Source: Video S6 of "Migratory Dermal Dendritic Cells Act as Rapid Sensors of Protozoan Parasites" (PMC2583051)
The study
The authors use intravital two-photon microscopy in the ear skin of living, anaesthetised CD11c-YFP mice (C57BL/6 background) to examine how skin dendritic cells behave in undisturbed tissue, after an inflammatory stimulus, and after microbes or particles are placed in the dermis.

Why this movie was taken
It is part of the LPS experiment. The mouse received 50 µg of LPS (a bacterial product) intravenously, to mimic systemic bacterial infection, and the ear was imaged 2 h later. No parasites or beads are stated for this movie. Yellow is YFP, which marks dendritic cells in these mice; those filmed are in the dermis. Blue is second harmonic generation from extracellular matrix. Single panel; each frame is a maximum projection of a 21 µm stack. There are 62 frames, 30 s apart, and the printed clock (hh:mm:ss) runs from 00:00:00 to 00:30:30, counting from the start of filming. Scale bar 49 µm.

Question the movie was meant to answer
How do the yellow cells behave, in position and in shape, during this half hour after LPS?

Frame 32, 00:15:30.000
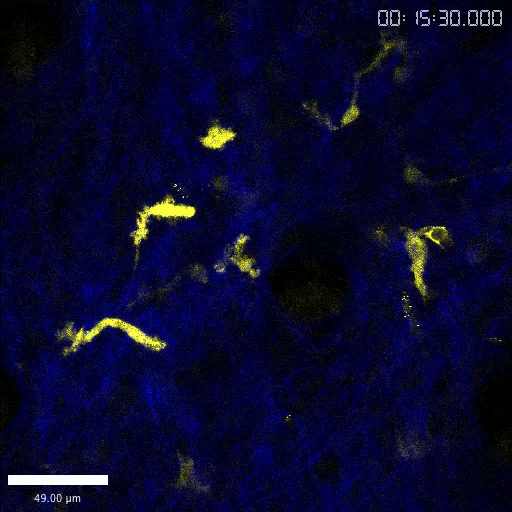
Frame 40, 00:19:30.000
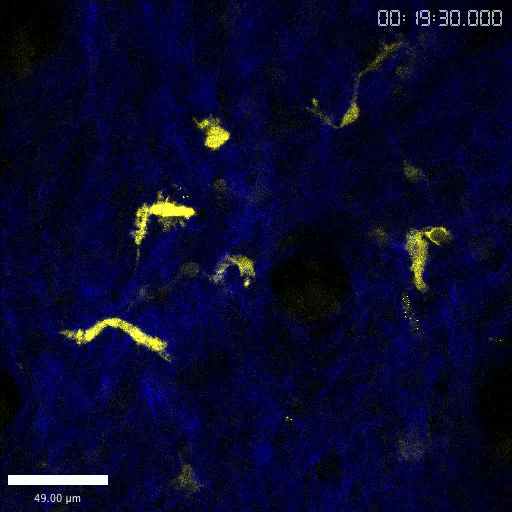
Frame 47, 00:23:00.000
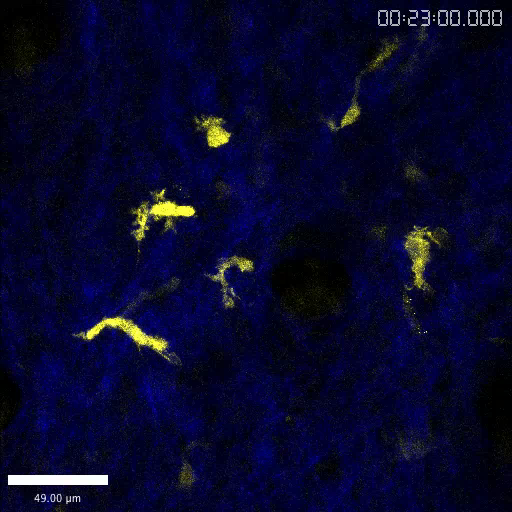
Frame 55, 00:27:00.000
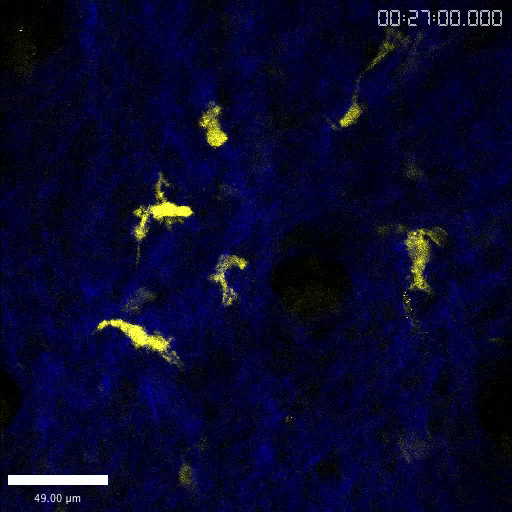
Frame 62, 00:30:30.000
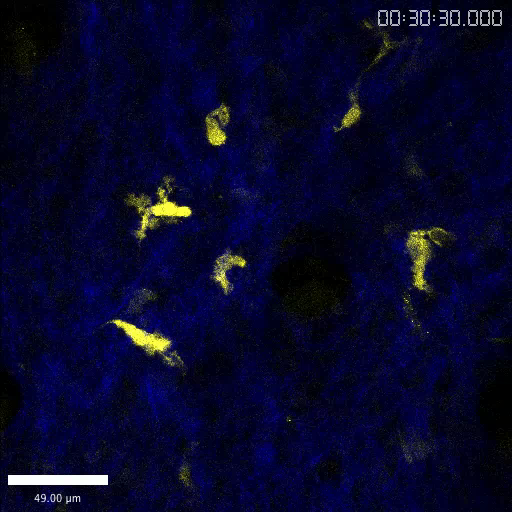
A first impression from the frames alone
The lobed cell keeps curving around the same small dark spot although it exchanges its limbs. Frames: from about 19 min the cell forms an arch, loses its short limb by about 21 min, grows the other limb, branches it, and ends as a crescent. The hollow of the curve stays at nearly the same tissue position, within roughly 3-4 µm by eye. Note 6 took the limb exchange as evidence against stable wrapping, but a constant hollow suggests a fixed unlabelled object. Inference: this could be a capillary, nerve, fibre bundle or arrested leukocyte that the cell is holding or patrolling.

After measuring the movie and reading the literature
Immune cell keeps curving round one fixed spot
One skin dendritic cell kept its inner curve within about two micrometres of the same place for 12 minutes while it swapped its arms, but nothing shows an object inside the curve, and many other slowed cells have equally fixed hollows.

What cannot be tested comes first: whether anything sits in the hollow. There is no z-stack and no vessel, nerve or leukocyte label, and the one general test of a matrix cause came out negative.

The observation holds, for one cell. From 19 min the lobed cell beside the follicle forms an arch, loses its right limb, grows a lower-left limb and ends as a crescent. A circle fitted to its inner edge wanders 0.7 µm RMS and at most about 2 µm, at any threshold; a second measure gives 1.1 µm. The centroid moves about 5 µm left while the fitted centre moves 1.6 µm right. Masks at frames 40 and 62 overlap by only 0.39, yet the upper-left inner wall hardly moves. The constancy is one wall from which limbs come and go, not a ring being held.

'Dark spot' is misleading. Matrix signal in the hollow is locally average before and during the arch (percentiles 0.49 and 0.56), and the unentered zone ranks 0.58 of 2084 placements. A narrow matrix-poor slot lies there beforehand, but the arch later covers its top. Yellow touches the rim of the core.

Does the wall follow matrix? In this cell, perhaps: before the arch, the future upper-left wall is 32.8 levels brighter than the future hollow (p about 0.001-0.002, sector chosen afterwards); the full contour gives only p=0.060. Over all testable hollows the match is significant in 3 of 32, near chance, and in 1 of 12 after LPS. I therefore put matrix fitting at 45% for this cell, plain shape persistence at 38% and a hidden object at 15%. All three are inference.

Fixed hollows are ordinary in slowed cells: 10 of 15 tracks in this movie and 11 of 29 in the 6 h LPS movie last at least eight frames, and in 14 of these 21 the hollow is steadier than its cell; in 7 it is not. In the resting movie 0 of 23 tracks reach eight frames, as expected of crawling cells, but that is one shorter movie.

The paper reports arrest after LPS and plots velocity and displacement; Fig. S2 shows this field with the arch unremarked. The nearest work is dendritic cells whose lobes split and retract around pillars in vitro (PMC12307229). What is left as new is a single in vivo example, of modest interest. A z-stack with vessel and nerve labels would decide.

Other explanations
(1) Shape persistence: a slowed cell keeps part of its outline without an external cause, about 38%. For: fixed hollows are common after LPS (21 of 44 tracks last at least 8 frames, S6 and S7) and this cell's 8-frame median wander lies within the range of the others; no matrix match in 29 of 32; the constancy is one wall. Against: IoU 0.39 and the hollow and centroid move oppositely; hollow steadier than cell in 14 of 21 lasting LPS tracks, though 7 of 21 are not. (2) Discrete unlabelled object in the hollow, about 15%. For: core hardly entered; narrow SHG-poor slot precedes the arch (by eye). Against: the unentered zone (182 px, 44 µm²) ranks 0.58 of 2084 placements; arch later covers the slot top; no label or outline. (3) Artefact, about 2%: drift corrected, threshold independent.

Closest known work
Nearest: PMC12307229 (opened passages): dendritic cells in pillar mazes; small obstacles split the lamellipodium and lobes retract. Same: limb exchange in a crowded space. Differs: in vitro, known pillars, chemotaxis. Left as new: only that a single LPS-slowed dermal cell in vivo keeps one inner wall fixed for 12 min while exchanging limbs. PMC2583051 (opened passages): same movie; reports arrest, not hollows. PMC9376816 (opened passages): fibroblast nuclei indent around microposts and collagen fibres; other cell type and structure. PMC4961461 (opened passages): dermal macrophages embrace labelled vessels around follicles; CD11c-negative, so only a lead. PMC3581585 (opened passages): dermal dendritic cells patrol the ear interstitium; no fixed hollow in the passages read.

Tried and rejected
Drift, repeated frames and threshold as cause. Hollow as an SHG void. The cell as unique. Hollows preferring dark or bright matrix: percentiles 0.06-0.95 over 13 hollows. Bright matrix wall as a general rule: 3 of 32. My own first claim of 70% for matrix moulding: lowered after a check. The S3 edge tracks of a check were dropped because they may be clipped; the matched-window S3 run in a check stopped with an error because no S3 track reached 8 frames, and a check gives the lengths. Resting against LPS is confounded by one movie each, 31 against 62 frames, and tracking that loses fast hollows.

